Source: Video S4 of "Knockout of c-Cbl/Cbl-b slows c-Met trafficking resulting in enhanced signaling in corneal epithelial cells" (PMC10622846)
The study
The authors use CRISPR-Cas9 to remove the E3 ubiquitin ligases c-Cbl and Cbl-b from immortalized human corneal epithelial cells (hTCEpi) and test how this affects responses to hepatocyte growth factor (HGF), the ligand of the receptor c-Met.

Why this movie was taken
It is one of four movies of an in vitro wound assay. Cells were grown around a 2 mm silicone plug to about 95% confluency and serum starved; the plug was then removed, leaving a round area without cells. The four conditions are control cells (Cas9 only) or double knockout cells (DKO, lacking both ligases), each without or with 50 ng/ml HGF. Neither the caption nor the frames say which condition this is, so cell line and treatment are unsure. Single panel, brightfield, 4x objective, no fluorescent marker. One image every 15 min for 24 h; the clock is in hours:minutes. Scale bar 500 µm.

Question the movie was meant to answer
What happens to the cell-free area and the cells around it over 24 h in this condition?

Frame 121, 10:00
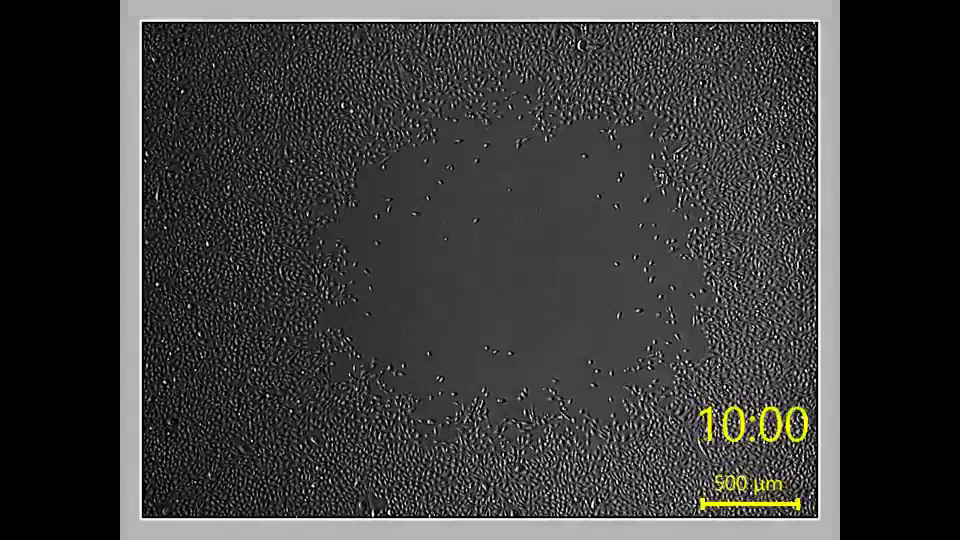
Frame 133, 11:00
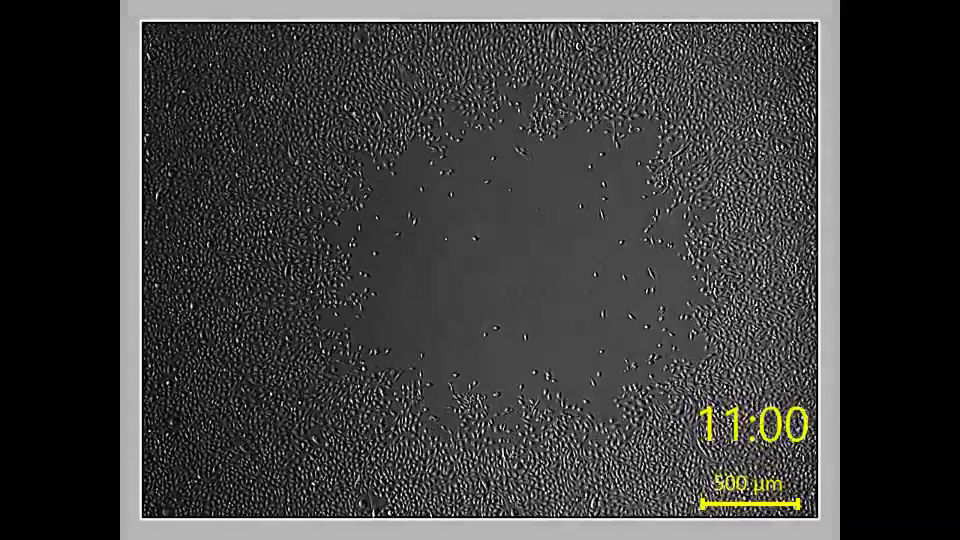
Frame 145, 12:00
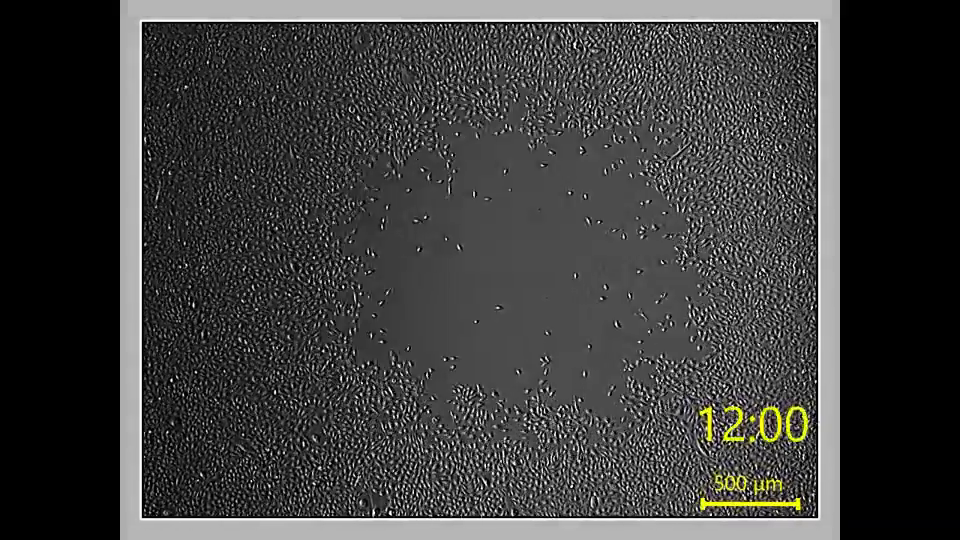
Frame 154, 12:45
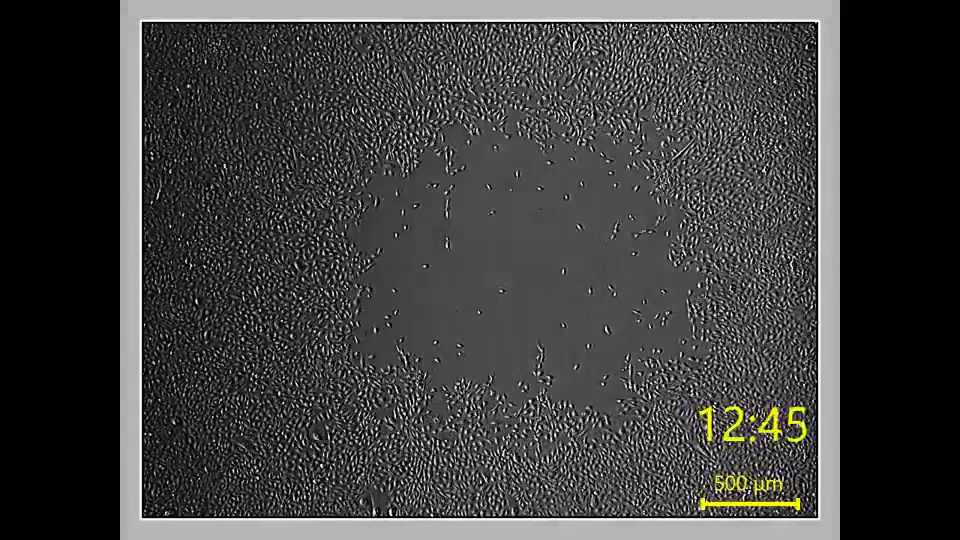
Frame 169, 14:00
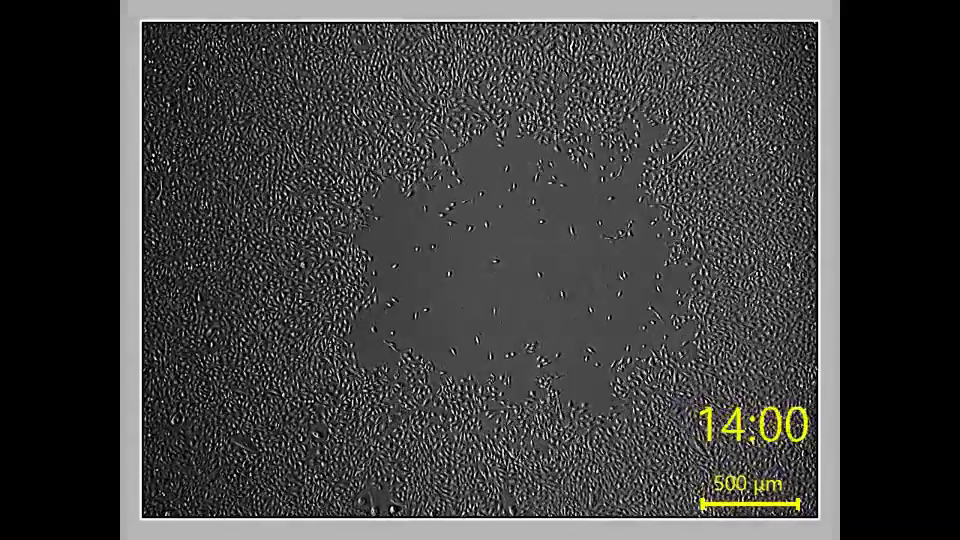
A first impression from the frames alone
A notch tip stays pinned in the closing direction for about 10 h while the sheet on both sides moves inward. By eye, the tip of this bare wedge hardly moves toward the wound centre between about 10:45 and 21:15, while the sheet on both sides advances. It shifts sideways by roughly 150-200 µm, about 15-20 µm/h, which is close to the flow of the neighbouring packed sheet. A second notch on the left flank is also nearly stationary from about 17:45 to 20:30, then fills from its sides. The notes call this delayed recruitment. A tip that moves with the tissue but does not close looks more like a crack or a seam between two diverging migration domains. A fixed substrate defect should not slide sideways with the sheet. Probably the cells at the tip are pulled equally from two sides, or lack a polarized leader.

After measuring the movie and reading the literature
A stalled wound notch that cells flow past
In one closing wound of corneal cells a bare notch barely advanced for about 10 hours while nearby cells streamed past its tip, but many other places on the rim of this and a second slow wound stall for 6 to 9 hours, so it is the slow end of an ordinary uneven front.

First what speaks against the finding. The notch does not ride with the sheet, and it is not a separate kind of event. The rim of this wound has 11 separate stalls of six hours or more, and the control wound without HGF has 14. The notch is the longest, 10.75 h, at the end of a continuous range.

The stall itself is real. From 10:00 to 20:30 the tip gains about 65 µm toward closure and moves about 55 µm sideways, and its sectors advance 6-8 µm/h against a median of 31.5. It fills by about 22:30. Markers carried by the measured flow from just behind the tip travel about 220 µm sideways and 240 µm toward closure in ten hours. The tip retreats until 13:00, roughly follows the tissue until 16:00, and then lags behind it. The tip is thus a place renewed by different cells. Bridges form, and around 17:00-18:30 the wedge partly refills and reopens deeper, so the first reader's condition for refutation is partly met.

Why it lags is inferred. Over the whole stall, inward flow behind the notch is at the 11th percentile of sectors and tangential stretch at the 98th. Across 20 measurable stalls in the two wounds, stretch is above the median in 15 and inward flow below it in 14, but only 6 are in the top quarter for stretch. A sheet moving into a shrinking circle normally converges, so weak convergence fits a slow sector. Different speeds on the two sides, clear at this notch only at 10:00-13:00, do not explain stalls in general: 8 of 20. Inflow above front advance occurs in 19 of 20 stalls, partly because stalls are chosen for low advance.

Not tested: forces, actin, leader cells, surface chemistry, and where the arriving cells go. A bad patch of dish is unlikely, since most of the bare wedge had been crossed before and all was covered by 24:00. The two HGF-treated wounds closed too early to test.

The mmc2 still identifies the movie as DKO without HGF. Fig. 5 shows the ragged masks, but the paper analyses total area only. The nearest work, PMC4510701, finds negatively curved MDCK edges fastest; a stalled notch in a loose corneal sheet is a modest contrast from one wound per condition. I rate it an ordinary rough-front effect.

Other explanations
Crack or seam riding with the tissue (about 5%): markers leave the tip behind; the rough match at 13:00-16:00 is the only evidence for it. Poor substrate (about 10%): slow tip motion does not exclude it. Against: 63-88% of pixels in the bare wedge as outlined at 15:00, 17:30 and 20:00 had been covered earlier (after 6:00) and all are covered by 24:00; the tip also shifts 55-120 µm. Needed and not possible here: recoating or surface imaging. Several transient gaps read as one (about 10%, partly true): bridging, refilling and deeper reopening around 12:30, 17:30-18:30, 19:00 and 21:00, although a wedge stays recognisable. Missing leader or balanced pulling: needs actin or traction data, cannot be tested. Drift or focus: static specks move about 3 px or less while followed, but were lost later (2 of 5 at once); uniform drift cannot stall one sector.

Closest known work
Nearest: PMC4510701 (opened): in MDCK gaps edge speed depends on curvature; negatively curved edges (sense of a circular gap, hence of a notch tip) move fastest and positive ones halt. Same: neighbouring edge regions advance unequally and some halt. Differs: here a negatively curved notch stalls, in a loose, cell-shedding sheet; curvature itself was not measured by me. PMC6110746 (opened): leaders at spaced sites with finite territories; gives uneven fronts, no lasting notch in passages read. PMC13404738 (opened): mm-scale circular gaps, undulating MDCK fronts, strain rates from PIV; no stalled notch in passages read. PMC12527913 (opened): crawling at convex, purse-string at concave edges. Left as new: one measured example of tissue flowing past a stalled notch in corneal cells.

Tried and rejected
Unequal speed of the two sides as the general cause: rejected, 8 of 20 stalls above median shear. Front advance against tangential stretch across sectors: negative in all 10 windows but shift p below 0.05 in only 4. Sectors lying further out against stretch: significant in main at 13-19 h and mmc4 at 7-10 and 13-16 h, near zero in mmc4 after 16 h. Slip as a special sign of this notch: rejected, 19 of 20 stalls, and over 10:15-20:30 17% of all sectors in main and 5% in mmc4. Coarse segmentation lost narrow tips; lowest-pixel tracking jumps at bridges, those frames were left out. 5 of 14 mmc4 stalls were unmeasurable. Searches covered titles and abstracts only.

